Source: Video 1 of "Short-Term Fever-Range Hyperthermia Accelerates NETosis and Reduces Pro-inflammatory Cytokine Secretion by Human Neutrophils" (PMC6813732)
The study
The authors expose neutrophils, freshly isolated from the blood of healthy donors, to 1 h at 39.5°C or 37°C and test what this short warming does to their responses to stimuli and bacteria, including cell death, release of extracellular DNA traps (NETs), phagocytosis and cytokine secretion.

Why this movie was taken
It follows living neutrophils stimulated with PMA (25 ng/ml), a chemical used to induce NETs, and kept for 1 h at 39.5°C and then at 37°C. It is a single panel merging three channels: differential interference contrast (grey, cell shape), NucSpot Live 488 (green, a DNA dye that enters intact cells) and propidium iodide (red, a DNA dye that enters only cells with a compromised plasma membrane). Green and red overlapping appear yellow. The stated interval is 30 s for 150 min; the printed clock, read as h:min:s, runs from 00:15:00 to 02:41:12 over 262 frames. Whether clock zero is PMA addition is not stated. No scale is given.

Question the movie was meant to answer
How do the cells, their DNA and their plasma membrane integrity change over time, if at all, under this treatment?

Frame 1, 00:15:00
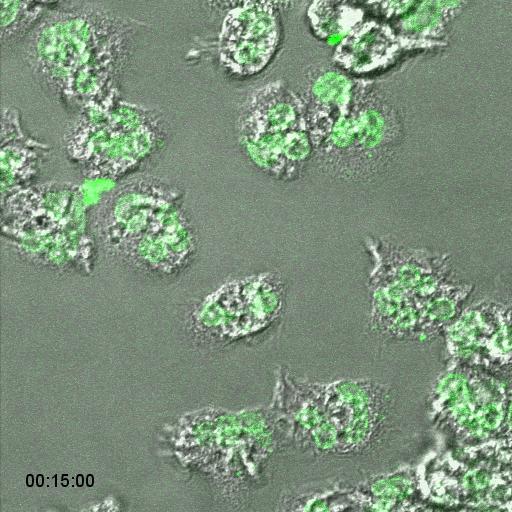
Neutrophils are short-lived blood phagocytes that carry their DNA in a few condensed lobes joined by thin bridges, within a cytoplasm packed with granules of proteases and antimicrobial proteins. PMA bypasses surface receptors and activates protein kinase C directly. In other work this drives the NADPH oxidase, and the resulting oxidants help granule enzymes such as elastase reach the nucleus, where chromatin loosens, the nuclear envelope fails and DNA finally escapes through a ruptured plasma membrane as a NET. Here the question is whether, and in what order, warmed cells take these steps; a single treated panel cannot by itself isolate the effect of heat.

At this point the cells look activated but intact. Most have flattened onto the substrate with thin, granular margins, and several keep pointed extensions or tails, consistent with PMA-driven adhesion and spreading, though contact with the surface alone could contribute. A few near the upper edge remain rounder and thicker. NucSpot still outlines separate lobes, many brighter at the rim, where condensed chromatin normally lies, so nuclear architecture persists. No clear propidium iodide signal appears, so plasma membranes still exclude it. The intense NucSpot clumps between some cells are probably debris or dye aggregates; without propidium iodide staining, they are not convincing NETs.

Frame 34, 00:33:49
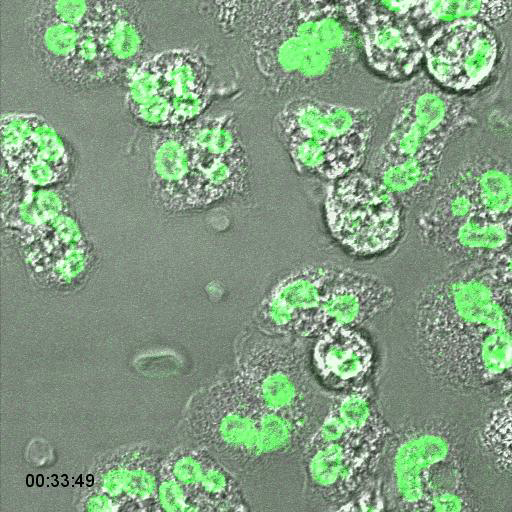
The neutrophils move from crawling to settled spreading, and their nuclei begin to change while their plasma membranes stay closed. Several cells first shift position, round up or put out short tails; later many lie flatter with broad, thin, granular skirts, consistent with sustained protein kinase C signalling to adhesion and the cytoskeleton. The response is uneven, as some cells are still rounded and thick-edged.

In the flattest cells, the lobes become plumper and smoother and stain more evenly with NucSpot, and one upper cell's lobes crowd into a nearly uniform cluster. This suggests early chromatin loosening, perhaps helped by oxidants and granule proteases, neither of which is measured here. Flattening also brings lobes into focus, and the late rise in NucSpot across most nuclei coincides with an irregular clock step, so brightness alone is weak evidence. Most nuclei remain lobed with sharp edges, so NucSpot shows no clear spill into the cytoplasm. Propidium iodide remains absent and no NETs appear.

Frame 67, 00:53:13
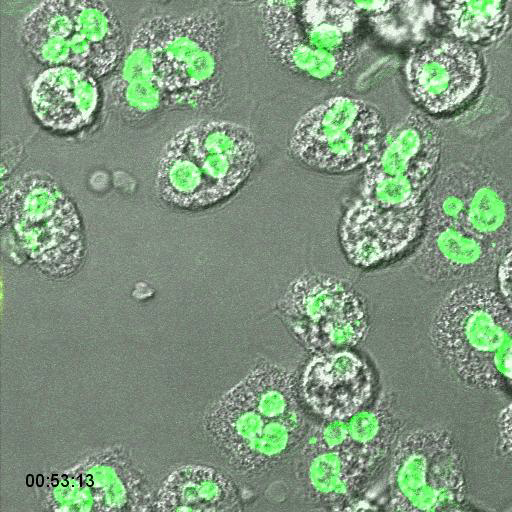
The neutrophils are pulling in their edges and rounding their nuclear lobes, but almost all still hold their membranes closed. The central-left cell stretches a pointed margin, then retracts it into a smooth oval, and the broad skirt of the lower cell shrinks. Crawling has not stopped: one left-hand cell moves up to the upper group and rounds there. This suggests cortical tension is beginning to outweigh spreading, probably through cytoskeletal remodelling under prolonged protein kinase C activity.

Several nuclei now appear as plump, near-spherical lobes, fitting early loss of nuclear shape. Yet NucSpot still shows rims and separate lobes, so chromatin has not mixed with cytoplasm. Dimmer, patchier nuclei in rounding cells may simply be leaving focus. The uniform upper cluster noted earlier resolved back into separate lobes, which weakens it as evidence of decondensation.

A small overlap of NucSpot and propidium iodide appears late at the left field edge, possibly the first membrane-compromised cell; too little is visible to call it a NET.

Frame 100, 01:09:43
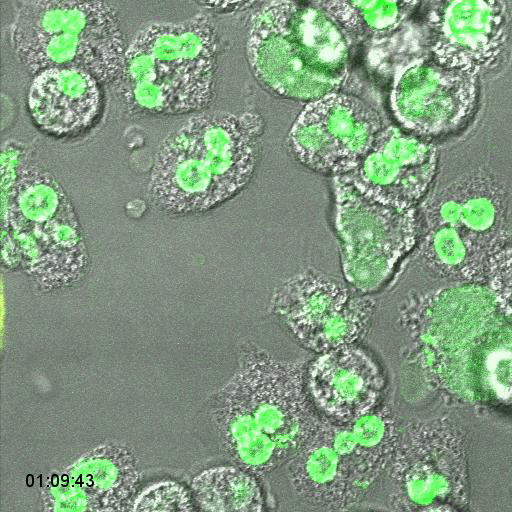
Several neutrophils now take the decisive nuclear step: their lobes lose separate identity and chromatin expands through much of the cell, while the plasma membrane still excludes propidium iodide. In the lower cell of the central-right cluster, the lobes swell and blur, then within about three minutes become one pale, diffuse NucSpot area. An upper cell and a large right-hand cell follow a similar course, and an upper-right round cell has just begun. NucSpot dims as it spreads, as expected if the same DNA occupies more volume.

Smooth chromatin replaces granular cytoplasm, which remains mainly at the margins. The nuclear envelope has probably failed, but without an envelope marker extreme nuclear swelling remains possible. In other work, oxidants and proteases prepare this step and chromatin's own swelling pressure helps drive it.

Neighbours keep distinct lobes, so timing is cell-specific. The right-hand cell was flat shortly beforehand, so marked rounding is not a prerequisite. No extracellular NET is evident.

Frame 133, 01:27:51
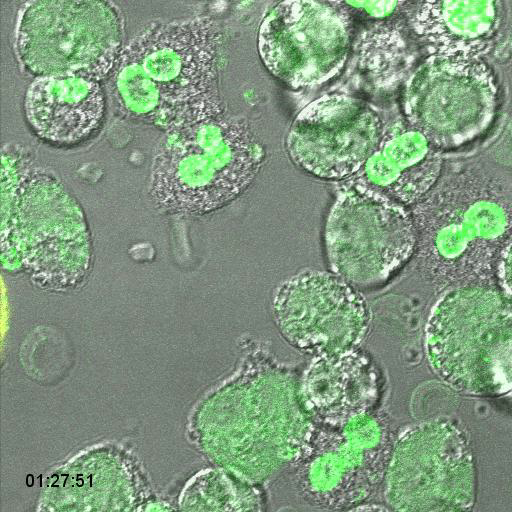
Chromatin expansion now spreads through much of the population, and PMA-treated neutrophils that complete it become swollen, rounder bodies without admitting propidium iodide. The lower-right cell goes from compact lobes to a nearly filled cell in about six minutes. The upper-left cell follows, then the large lower-central one, whose lobes first merge into a rough mass before expanding, and finally the left-hand cell. Granular cytoplasm is pushed to a thin rim.

Rounding often follows this step: the right-hand cell loses its ragged skirt and the tapered cluster cell becomes oval. This weakens my earlier suggestion that cortical tension leads; chromatin swelling and loss of cytoskeletal support probably contribute, as in other NETosis work, where cells also round up while chromatin expands (PMC6138659).

Several neighbours keep bright, rimmed lobes, some fusing into fewer, plumper ones. Propidium iodide stays confined to the left field edge, so chromatin release into the cell clearly precedes membrane failure. The faint drifting discs, ringed face-on and rod-like edge-on, are probably contaminating red cells or their ghosts, not NETs.

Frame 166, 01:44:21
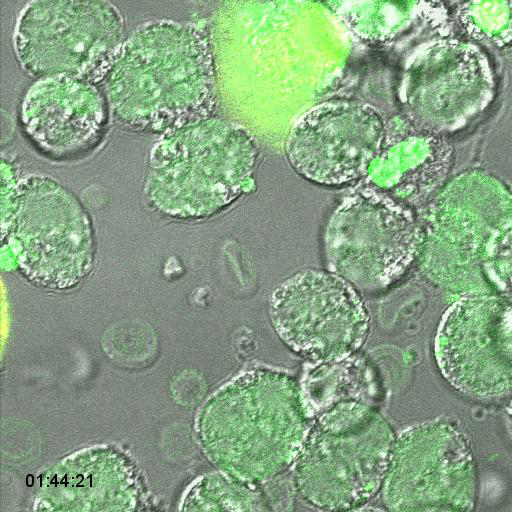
One neutrophil completes the last step almost at once: the swollen upper-central cell, its chromatin dispersed for over 20 minutes, still has a full rim at 01:28:21 and is bursting at 01:28:51. Bright DNA first appears on its exposed left side; by 01:29:21 the rim is gone, propidium iodide fills the cloud, and the DNA reaches toward neighbouring cells. This is the first convincing NET, although out-of-focus glow may exaggerate its spread. About three-quarters of the final spread is reached within a minute, probably because swollen chromatin pushes through a weakened cortex; the cloud then barely grows. NucSpot brightens despite the expansion, probably because the DNA is more accessible to dye. Propidium iodide then fades by about half, perhaps through bleaching or competition between dyes, so its strength does not track membrane damage.

Meanwhile, the remaining lobed cells convert one by one: the lower cell first, then the central-left, right-hand and upper-left cells, with the small left-hand cell now dispersing. Lobes swell and merge before chromatin fills each cell over a few minutes. One right-hand neighbour still has compact lobes. Most converted cells still exclude propidium iodide, some after more than 30 minutes, so rupture follows a separate, variable delay.

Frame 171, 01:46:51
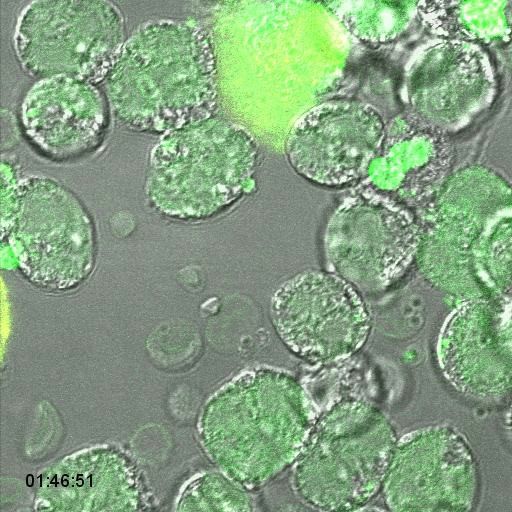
The neutrophils are mostly holding at the stage each had reached, and no new membrane rupture occurs in these two and a half minutes. The NET from the upper-central cell keeps almost the same outline and still stains with both NucSpot and propidium iodide. Its expansion therefore came as a brief burst, probably ending once the swelling pressure of confined chromatin was relieved; adhesion to the surface and neighbours may also hold it in place.

The other swollen cells keep their rims and exclude propidium iodide, so dispersed chromatin can remain confined by the plasma membrane and what is left of the cortex. The lobed right-hand neighbour is only edging toward conversion: its two lobes stay bright and separate, and the lower one becomes slightly plumper and smoother without filling the cytoplasm, consistent with early nuclear softening.

The drifting discs tumble into crescent and dumbbell profiles, which supports red cells or their ghosts over NETs.

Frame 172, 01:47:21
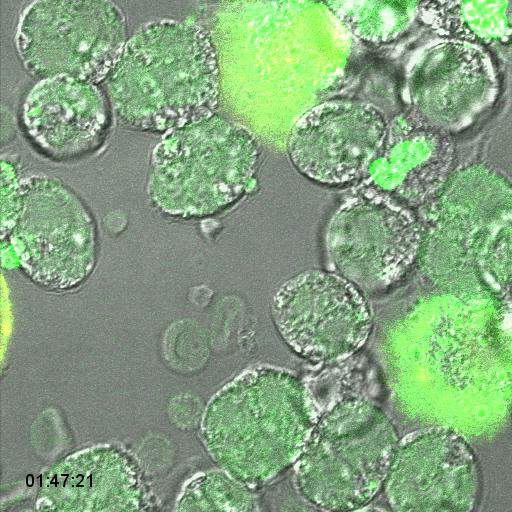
A second neutrophil ruptures: the swollen right-hand cell, which still had a sharp rim and evenly dispersed chromatin 30 seconds earlier, now releases its DNA as a NET. Its rim is gone on the exposed side, and a NucSpot-bright cloud spreads well beyond the former edge into the open space to the left and below, while granular remnants stay near the middle. Such speed suggests that chromatin already under swelling pressure escaped when the membrane and weakened cortex gave way; active crawling or slow leakage would not explain it.

NucSpot brightens sharply although the DNA now occupies more space, probably because dye in the medium can reach it freely. Propidium iodide is present but faint across the cloud, much as in the first half-minute of the upper-central NET, which then stained fully within the next 30 seconds. Dye entry and binding probably take tens of seconds, so propidium iodide dates a burst only slightly late. Adjacent swollen cells keep their rims, so rupture remains cell-specific.

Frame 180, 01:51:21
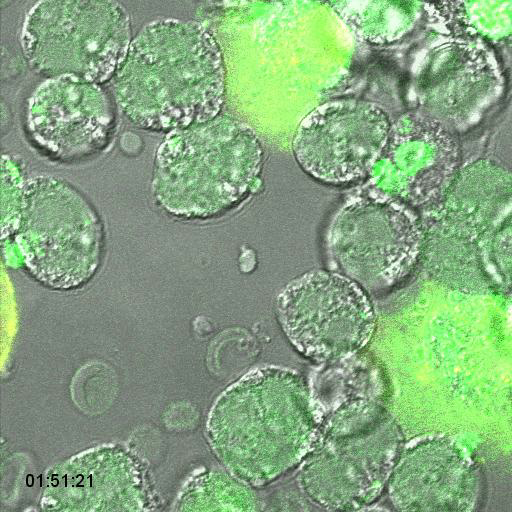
The second NET spends its remaining driving force quickly: its DNA spreads until it meets the neighbouring cells, gaining about 30% in area within 90 seconds, then nearly stops. This again fits a burst of chromatin decompression, with neighbours and substrate adhesion probably helping to confine the cloud. NucSpot-stained DNA now veils the granular remnants at its core. Propidium iodide peaks within 30 seconds, at 01:47:51, then slowly fades as it did in the first NET, so it reaches burst chromatin promptly; bleaching or dilution could explain the fall.

The swollen lower-right neighbour probably opens a small local breach. By 01:48:51, a bright NucSpot tuft replaces the granular patch on its edge facing the NET, then persists and enlarges slightly, while the rest of the cell keeps its rim and diffuse chromatin. A limited extrusion seems likely, but NET DNA sticking there is possible. The swollen cell at the bottom edge also nearly doubles its NucSpot signal from about 01:48 with almost no propidium iodide, which suggests its membrane has begun to leak.

The late-converting lobed cell's nucleus becomes rounder and blurrier, yet its lobes remain distinct. Most swollen neighbours stay closed despite touching extracellular DNA, so contact alone does not promptly trigger rupture.

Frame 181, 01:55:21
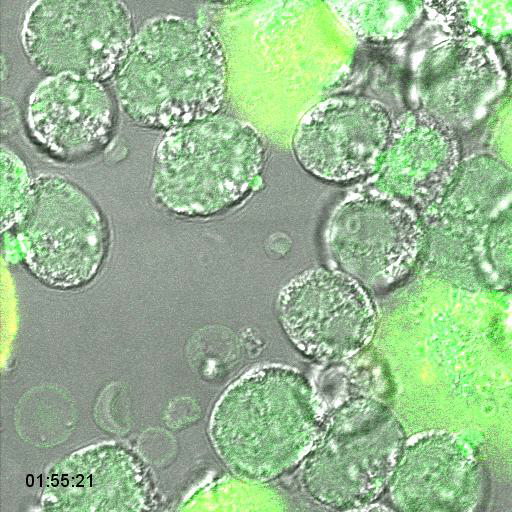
The last clearly lobed neutrophil, in the right-hand cluster, now disperses its chromatin while its membrane still excludes propidium iodide. Its two plump lobes lose their rims and merge into one mottled, dimmer NucSpot area, pushing granular cytoplasm toward the edge. Brighter patches and a small separate body above show that mixing is incomplete. The nuclear envelope has probably failed, which fits the earlier softening, and the step takes no more than four minutes despite its late start.

Rupture is also spreading. The swollen cell at the bottom edge, already brightening before this recording gap, now shines strongly with NucSpot, stains clearly with propidium iodide and extends beyond its former margin, so its leak has probably become NET release, though much of it lies outside the field. A similar cloud enters at the right edge from a cell whose rupture we cannot see.

The two older NETs barely expand, and the lower-right neighbour keeps its rim and small DNA tuft, so its suspected breach has not become full rupture.

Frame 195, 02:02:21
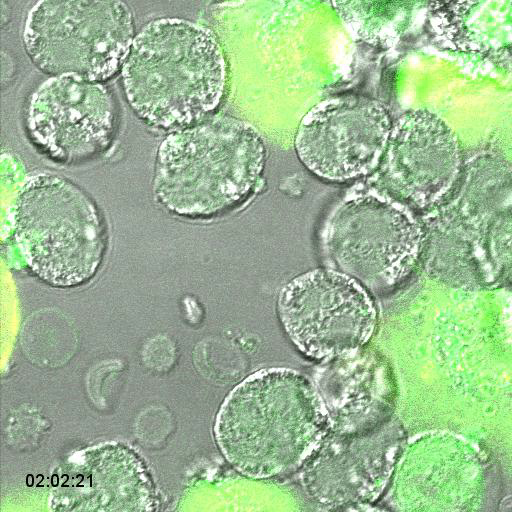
The population now has no clearly lobed neutrophil left, as the last converting cell finishes mixing its chromatin. Its mottled mass becomes nearly uniform over about three to four minutes, and NucSpot dims as DNA fills the cell and presses granules to the rim. Loss of nuclear confinement and continued decondensation probably drive this.

The swollen upper-right cell ruptures between 02:00:21 and 02:00:51, with DNA emerging first on its lower right side, and releases a broad NET while granular material stays along its upper side. Propidium iodide is faint in that first half-minute and strong by 02:01:21, the same sequence as in the earlier bursts.

The lower-right neighbour gradually brightens with NucSpot but keeps its rim and gains only a very faint propidium iodide signal. A small leak could admit both dyes slowly, fitting the suspected breach, though its tuft has faded and may have been adherent DNA. At the left edge, a cell brightens with traces of propidium iodide, suggesting its membrane is failing. Most other swollen cells remain closed.

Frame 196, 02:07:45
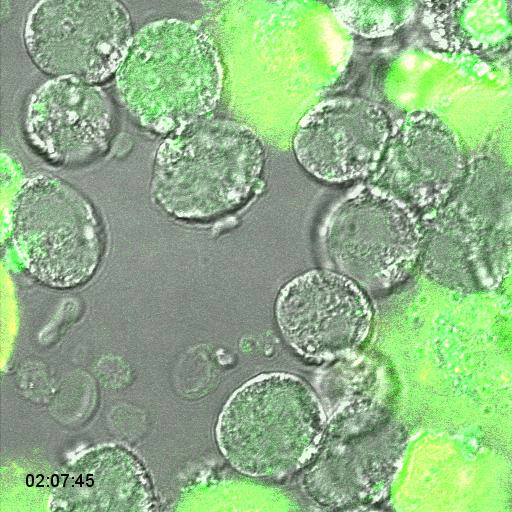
The lower-right neutrophil now completes the slow membrane failure suspected earlier. At 02:02:21 it was NucSpot-bright but still rimmed; now propidium iodide stains its DNA in patches, the right-hand rim is lost, and a NET spreads into the adjoining space. Its gradual brightening was therefore probably an early leak that let in extra dye before the weakened cortex gave way. The second NET, by contrast, burst from a cell that looked sealed 30 seconds earlier, so rupture may follow either a leaky phase or an abrupt tear.

The swollen cell just left of the first NET may be entering that leaky phase: NucSpot rises across its whole interior while its rim persists and propidium iodide is barely detectable. The large gap between the two dyes marks leaking cells, unlike bursts, where both arrive within about a minute. Glow from the NET could contribute, but the cell below, also beside it, does not brighten similarly.

A DNA cloud with propidium iodide also enters at the lower left field corner, from a cell mostly out of view. Most other swollen cells stay closed, and the left-edge cell shows no clear further failure. Older NETs hold their extent, so expansion remains brief even as new ruptures continue.

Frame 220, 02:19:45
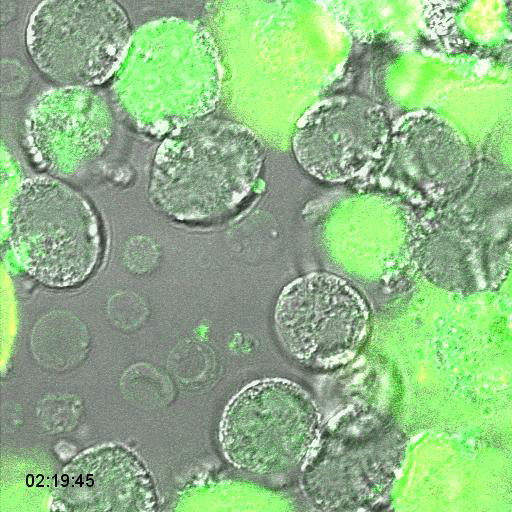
Membrane failure spreads to more of the swollen neutrophils, but DNA does not always burst out. The central-right cell, closed at 02:09:45, loses its smooth rim by 02:11:45. NucSpot then climbs for about four to six minutes and levels off, while the chromatin stays a compact ball with granular remnants at its side. Dye has probably gained free access, yet the DNA hardly expands, so I should not treat rapid decompression as the general outcome of rupture. Residual cortex or incompletely loosened chromatin may hold it together. Propidium iodide remains weak at most, again lagging behind.

The cell left of the first NET keeps brightening with NucSpot within its old outline; this supports a slow leak over NET glow. Its lower-left neighbour brightens only after about 02:15:45, with its rim breaking down and DNA bulging from its lower edge. A top-edge cell also loses its rim late, and the compact DNA in the upper-right corner gains propidium iodide. Several neighbours remain sealed.

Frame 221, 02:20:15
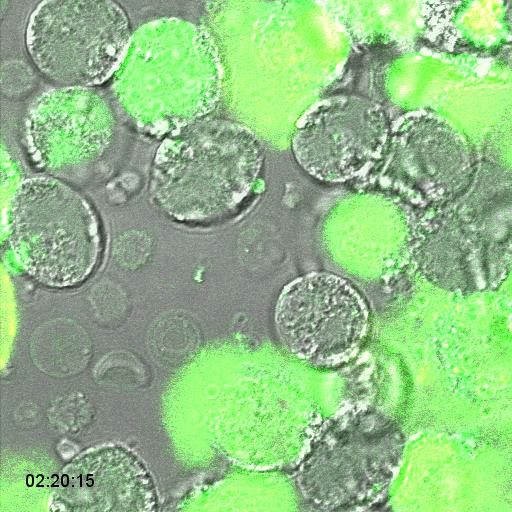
The swollen lower-central neutrophil ruptures within a single 30-second interval and throws out a NET. Just before, it had a complete rim and only faint, even NucSpot staining. Now a bright DNA cloud spreads up and left into open space, with a smaller wedge pushed between the two right-hand neighbours. The rim survives along the bottom and lower right, and granular remnants still mark the former cell body. The membrane and cortex therefore probably gave way mainly on the free side, letting compressed chromatin swell outward while granular material largely stayed behind. Neighbours may brace the cell or simply block the DNA's path.

This repeats the abrupt route of the second NET and contrasts with the compact ball above. The cell was brighter than its sealed neighbours beforehand, but that signal had stayed nearly level for more than 20 minutes, so a growing leak like that of the lower-right cell is unlikely. Propidium iodide is so far faint across the cloud, as in the first half-minute of earlier bursts. The touching neighbours keep their rims, and the leaking left-hand cells barely change.

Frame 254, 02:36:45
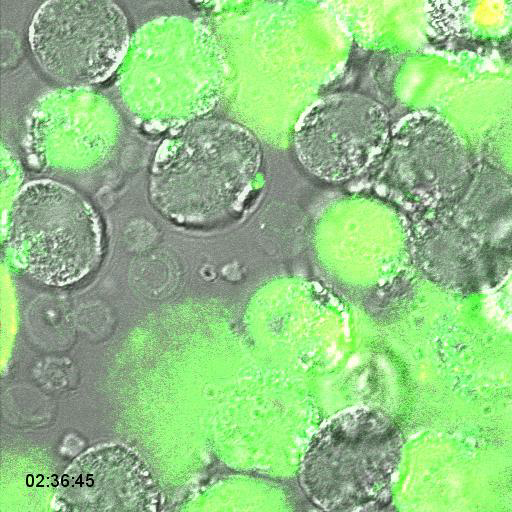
The lower-central NET keeps loosening for about eight minutes before it stalls. Its fastest visible spread comes within the first one to two minutes; its leading edge then creeps into open space, thinning and fraying until about 02:28. The initial burst probably gives way to slower swelling of unconfined chromatin, so my earlier "brief burst" does not describe every NET. The rim left along its lower side also breaks down.

The small granular neutrophil above shrinks by about a tenth in diameter and its smooth chromatin area turns granular after this NET reaches it, yet it admits no extra dye until 02:32:45. It then ruptures by 02:33:15: NucSpot floods it, propidium iodide marks DNA on its right side, and chromatin bulges left while the rim persists at upper right. It had spent about twelve minutes beside this NET and 45 beside the second one, which argues against contact as an immediate trigger. The shrinkage suggests water loss or cortical change before rupture; delayed damage from NET-bound proteases is possible.

The compact ball enlarges slightly and gains modest propidium iodide, and the leaking left-hand cell becomes more uniformly NucSpot-bright. Several swollen neighbours still hold.

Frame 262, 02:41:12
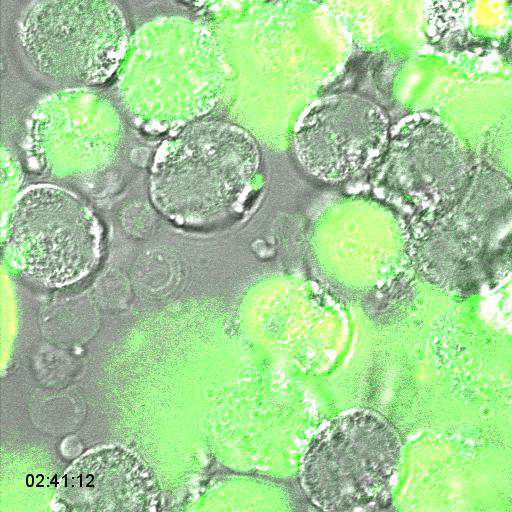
The DNA of the small neutrophil that ruptured last becomes more fully exposed: propidium iodide now marks much of its interior, again after NucSpot flooding. The round neutrophil that had sat out of focus between the two large NETs disappears between 02:39:42 and 02:40:12, and the shadow it cast on the sealed cell below clears too. NucSpot and propidium iodide hardly rise where it sat, so no fresh NET is evident; it may have collapsed or come loose and drifted away.

The upper-left swollen cell probably starts to fail: its rim softens, its outline broadens slightly to the left and faint NucSpot rises inside, without propidium iodide. DNA bulges a little further from the leaking cell below it. The lower-central NET and compact ball barely change.

Several cells with dispersed chromatin still keep their rims and exclude propidium iodide as the movie ends. Across the cells followed, lobes lose their shape and chromatin disperses first; membrane failure follows after very different delays, abruptly or through a leak. Without a 37°C panel, heat's contribution remains unresolved.

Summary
PMA-stimulated neutrophils dismantle their nuclei before their plasma membranes fail. At 00:15:00 they are spread, lobed and propidium iodide-negative. By about 00:34 many flatten and lobes become plumper; from about 00:53 margins retract. Around 01:04–01:08 the first lobes merge and chromatin expands through the cell. Most neighbours follow by 01:44, and the last clearly followed lobed cell between 01:51 and 02:02. Cells round and granules move to the rim. Protein kinase C, oxidants and proteases probably drive this, as in other work, but none is measured here.

Rupture of a fully followed cell begins at 01:28:51 with the first convincing NET, followed abruptly by others at 01:47:21, 02:00:51 and 02:20:15. Some cells instead leak first, such as the one releasing DNA by 02:07:45, and one keeps its exposed DNA as a compact ball. The swelling pressure of confined chromatin probably powers the bursts, as measured in other work (PMC6138659). Several swollen cells remain sealed at 02:41:12.

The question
The movie answers the descriptive question clearly for most fully visible cells. Lobed nuclei within closed membranes (00:15:00) become dispersed chromatin still enclosed and propidium iodide-negative (01:27:51); NETs then appear (01:28:51 and 01:47:21) and accumulate (02:07:45 to 02:41:12). Propidium iodide follows abrupt bursts within about a minute, then fades, but stays faint for many minutes in leaking cells, so the start of a leak is only partly resolved. Nuclear envelope failure is inferred, and recording gaps of up to five minutes hide some ruptures. The effect of warming is not answered: there is no 37°C or unstimulated panel, and the field is small. Because clock zero is undefined, the start of chromatin dispersal cannot be related to the temperature step.

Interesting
1. Chromatin dispersal does not set rupture time. One upper-central cell bursts a little over 20 minutes after dispersal, the right-hand cell after about 40, whereas a dispersed neighbour stays sealed for over 85. Cell size, cortex strength or membrane repair may differ; in other work smaller cells rupture sooner (PMC6138659). The variability is clear, the cause a guess; label actin and membrane, and perturb each after dispersal.

2. The upper-right corner neutrophil seems to be an exception: its DNA stays compact and NucSpot-bright throughout, while propidium iodide enters slowly from about 01:40, rises most around 02:15 and is strong at 02:41:12. It may die by another route, such as secondary necrosis. Confidence is low, since it is cut by the field edge; image larger fields with caspase, histone and envelope markers.

3. DNA often escapes toward open space while granular remnants stay behind (01:28:51, 01:47:21, 02:20:15). Neighbours may brace the membrane or merely block DNA, and some granule material may not travel with the NET. In other work the rupture point instead often lies where chromatin has least room to expand (PMC6138659). The asymmetry is fairly sure, its cause not; compare isolated and micropatterned cells, with elastase labelled.

